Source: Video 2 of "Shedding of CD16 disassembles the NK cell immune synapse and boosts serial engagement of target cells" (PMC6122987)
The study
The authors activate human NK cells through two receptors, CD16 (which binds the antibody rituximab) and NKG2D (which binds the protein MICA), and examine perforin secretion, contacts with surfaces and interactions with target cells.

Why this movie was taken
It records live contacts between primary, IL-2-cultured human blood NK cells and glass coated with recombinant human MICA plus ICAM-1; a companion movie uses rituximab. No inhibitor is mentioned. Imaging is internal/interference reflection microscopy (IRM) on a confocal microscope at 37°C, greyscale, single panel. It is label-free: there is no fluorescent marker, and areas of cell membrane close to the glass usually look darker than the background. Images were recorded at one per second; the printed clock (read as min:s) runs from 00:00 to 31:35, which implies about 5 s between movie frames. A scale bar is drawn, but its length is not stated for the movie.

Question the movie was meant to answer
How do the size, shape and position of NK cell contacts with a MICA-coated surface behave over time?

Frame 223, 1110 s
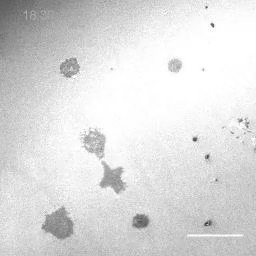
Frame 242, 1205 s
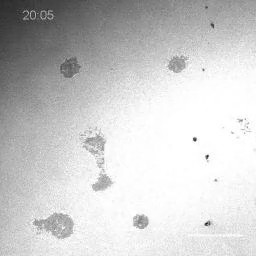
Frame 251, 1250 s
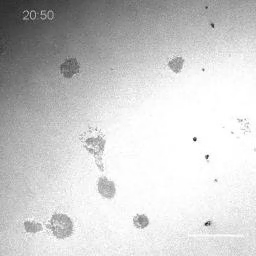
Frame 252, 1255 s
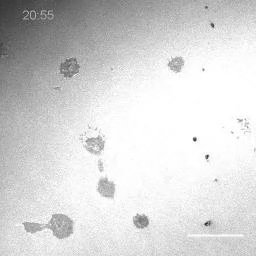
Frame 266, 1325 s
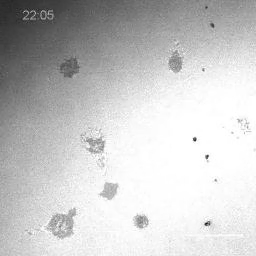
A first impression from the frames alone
The departing central contact leaves a dotted outline and bar near its original footprint. In the frames, the margin opposite the first foothold breaks into dots from about 1110 s, and dots stay near that outline to the end. After the strand to the new contact is lost (about 1880 s), a ring of dots with a bar across it remains at the old site. It could be retraction fibres, membrane left on the ligand, or a second weakly attached cell. If membrane is left behind, a killer could deposit receptor or vesicle material where it had been; that is a guess. The dots keep changing, so a live attachment is not excluded.

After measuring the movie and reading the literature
One shifting killer cell keeps a dotted footprint
One of five natural killer cells on a MICA-coated surface shifted its main contact sideways while its old round contact shrank to fixed rim dots and a changing dark bar, but the movie stops about 20 seconds after the last visible link, so it cannot show that material was left behind.

The test that matters most cannot be run: this movie has no transmitted light or membrane label, and it ends 20-25 s after the last link disappears. It cannot show that anything was left behind. What it shows is one cell in five.

A natural killer cell on MICA and ICAM-1 begins as a compact contact about 9 µm wide. Around 15 minutes it pushes out a lobe, and from about 1110 s the opposite margin breaks up, as the first reader said. The dark share of the old footprint falls from 0.77 to 0.42. Isolated fixed dots, absent before, number 11, 5 and 8 in later windows; empty boxes and the four other cells have none. Half of rim minima recur within a pixel after 500 s, against 7% by chance. Debris hardly drifts, so this is not stage movement.

The word 'departing' needs care. The first lobe became isolated by 7-12 µm in 10 of 12 sampled frames, then shrank away while the old contact partly re-filled. A missing strand in IRM therefore does not mean a severed cell. The cell then reached left, and the old contact thinned to 0.23. The final gap of 7-10 µm is within or below the range already seen without departure. The bar continues to flicker after the strand is lost as it did before, at the level of the live new contact and well above debris, and it changes more than a stable neighbour over the same 100 s. That favours a live or barely severed attachment. The tail pulling back at the new contact speaks the other way.

Several results narrow the claim. Four lobe retractions left no fixed dots; the other cells' main contacts lost little area, so they test it weakly. A dotted patch at the right edge has 14 fixed sites although no cell departed there, so fixed dots alone prove neither departure nor deposit. Rear dots on rituximab fade within a minute or so. Flicker and halo tests are not clean.

My reading is incomplete rear release in this one cell; the membrane identity and cause are inferred. The paper calls MICA cells static, and Fig. 6C shows this field for only 6 minutes, before the event. NK cells removed from MICA leave secretions, and T cells leave ectosomes and microvilli particles. What remains new is a single live, label-free sequence. A membrane dye with transmitted light, followed for many minutes after the cell clears, would settle it.

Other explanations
A. Membrane or secretions left after true departure (about 18%). For: pinned rim dots; NK cells on MICA leave perforin clusters and SMAPs. Against: the bar changes unlike debris (0.66 vs 0.98); only 20-25 s clear; 0 of 4 lobe retractions left dots, although lobes stay for less time than the first contact. Those secretions were seen by fluorescence after cell removal; IRM visibility untested.
B. Cell body still over the old site, new contact only a lobe (about 12%; overlaps with the best reading). For: in excursion 1 the foothold vanished and the old site recovered. Against: in excursion 2 the old contact fell to 0.23, lower than before, and the new one stayed large. Mean brightness inside the old outline equals outside at the end (2.1 vs 2.3, SD 2.5), so no overhanging membrane is measured; a per-pixel count gave more bright pixels inside (0.10 vs 0.00 in an empty box), so this test is mixed, and the near-white background weakens it.
C. A second, weakly attached cell (about 4%). For: the right-edge patch is dotted, stays to the end, has 14 fixed sites and no departed cell. Against: the central dots are continuous in place and time with the first cell's rim; no arrival is seen.
D. Artefact (about 1% for the dots). Debris drift is 0.7 px or less; fixed sites are 0 in empty boxes and 0 in the four other cells. Contrast near white may exaggerate thinning: by frame 380 other masks also read TL 0.44, BM 0.28, BL 0.70.

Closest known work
NEAREST OPENED: PMC7519227 (keyword passages): NK cells on MICA+ICAM-1 slides leave perforin SMAPs, and NKp30-stimulated ones also CD63 vesicles, with a 'shadow' of the cell's position. Same: cell type, ligand, material left at the contact. Differs: chemical detachment and staining, no live departure.
PMC6128830 (opened, keyword passages): T cells leave microvilli-derived particles, more as kinapses; TIRF and EM. Same: particles behind an activated lymphocyte that moves off. Differs: labelled T cells on bilayers or anti-CD3 glass; no IRM rim pattern.
PMC6748831 (opened, keyword passages): T cells breaking synapse symmetry leave ectosome trails. Same: synapse-to-kinapse residue. Differs: helper T cells, fluorescent receptors on a bilayer.
PMC11473597, PMC9786993 (search text only): migrasomes and retraction fibres behind migrating cells. PMC2994845 (search text only): calpain 2 controls LFA-1 adhesion turnover in T cells on ICAM-1.
PMC6122987 (source, opened): calls MICA contacts stable; the remnant is not described.
LEFT AS NEW: one label-free live sequence of one NK cell whose old MICA contact keeps fixed rim sites and a changing bar while a new contact forms.

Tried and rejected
Artefact: debris drift, empty boxes, shifted-position chance and four other cells do not produce the dots. Strand loss in IRM as proof of departure: rejected, excursion 1 had equal or larger gaps and then withdrew. A general habit of leaving dots on MICA: rejected, 1 of 5 cells and 0 of 4 lobes, though the other four main contacts lost at most 93 px, so they tested it weakly. Corrected from my first draft: the bottom-middle cell loses contact area in place but leaves no isolated fixed dots (0 sites), so it is not a second example; Video 1 dots fade and are not pinned. Raw rim-minima counts do not show break-up (10 and 6 before it), so fixed sites replace them. Bar decorrelation alone does not separate live from inert: at 5 s to 120 s lag it fell 0.83 to 0.52, the right-edge patch 0.95 to 0.82, the intact contact earlier 0.72 to 0.64, and the pinned rim itself 0.64 to 0.48. Bright-halo tests disagree. The box labelled debris in a check missed the debris; checks replace it. Ten title/abstract searches found no IRM ring-and-bar remnant of an NK cell.

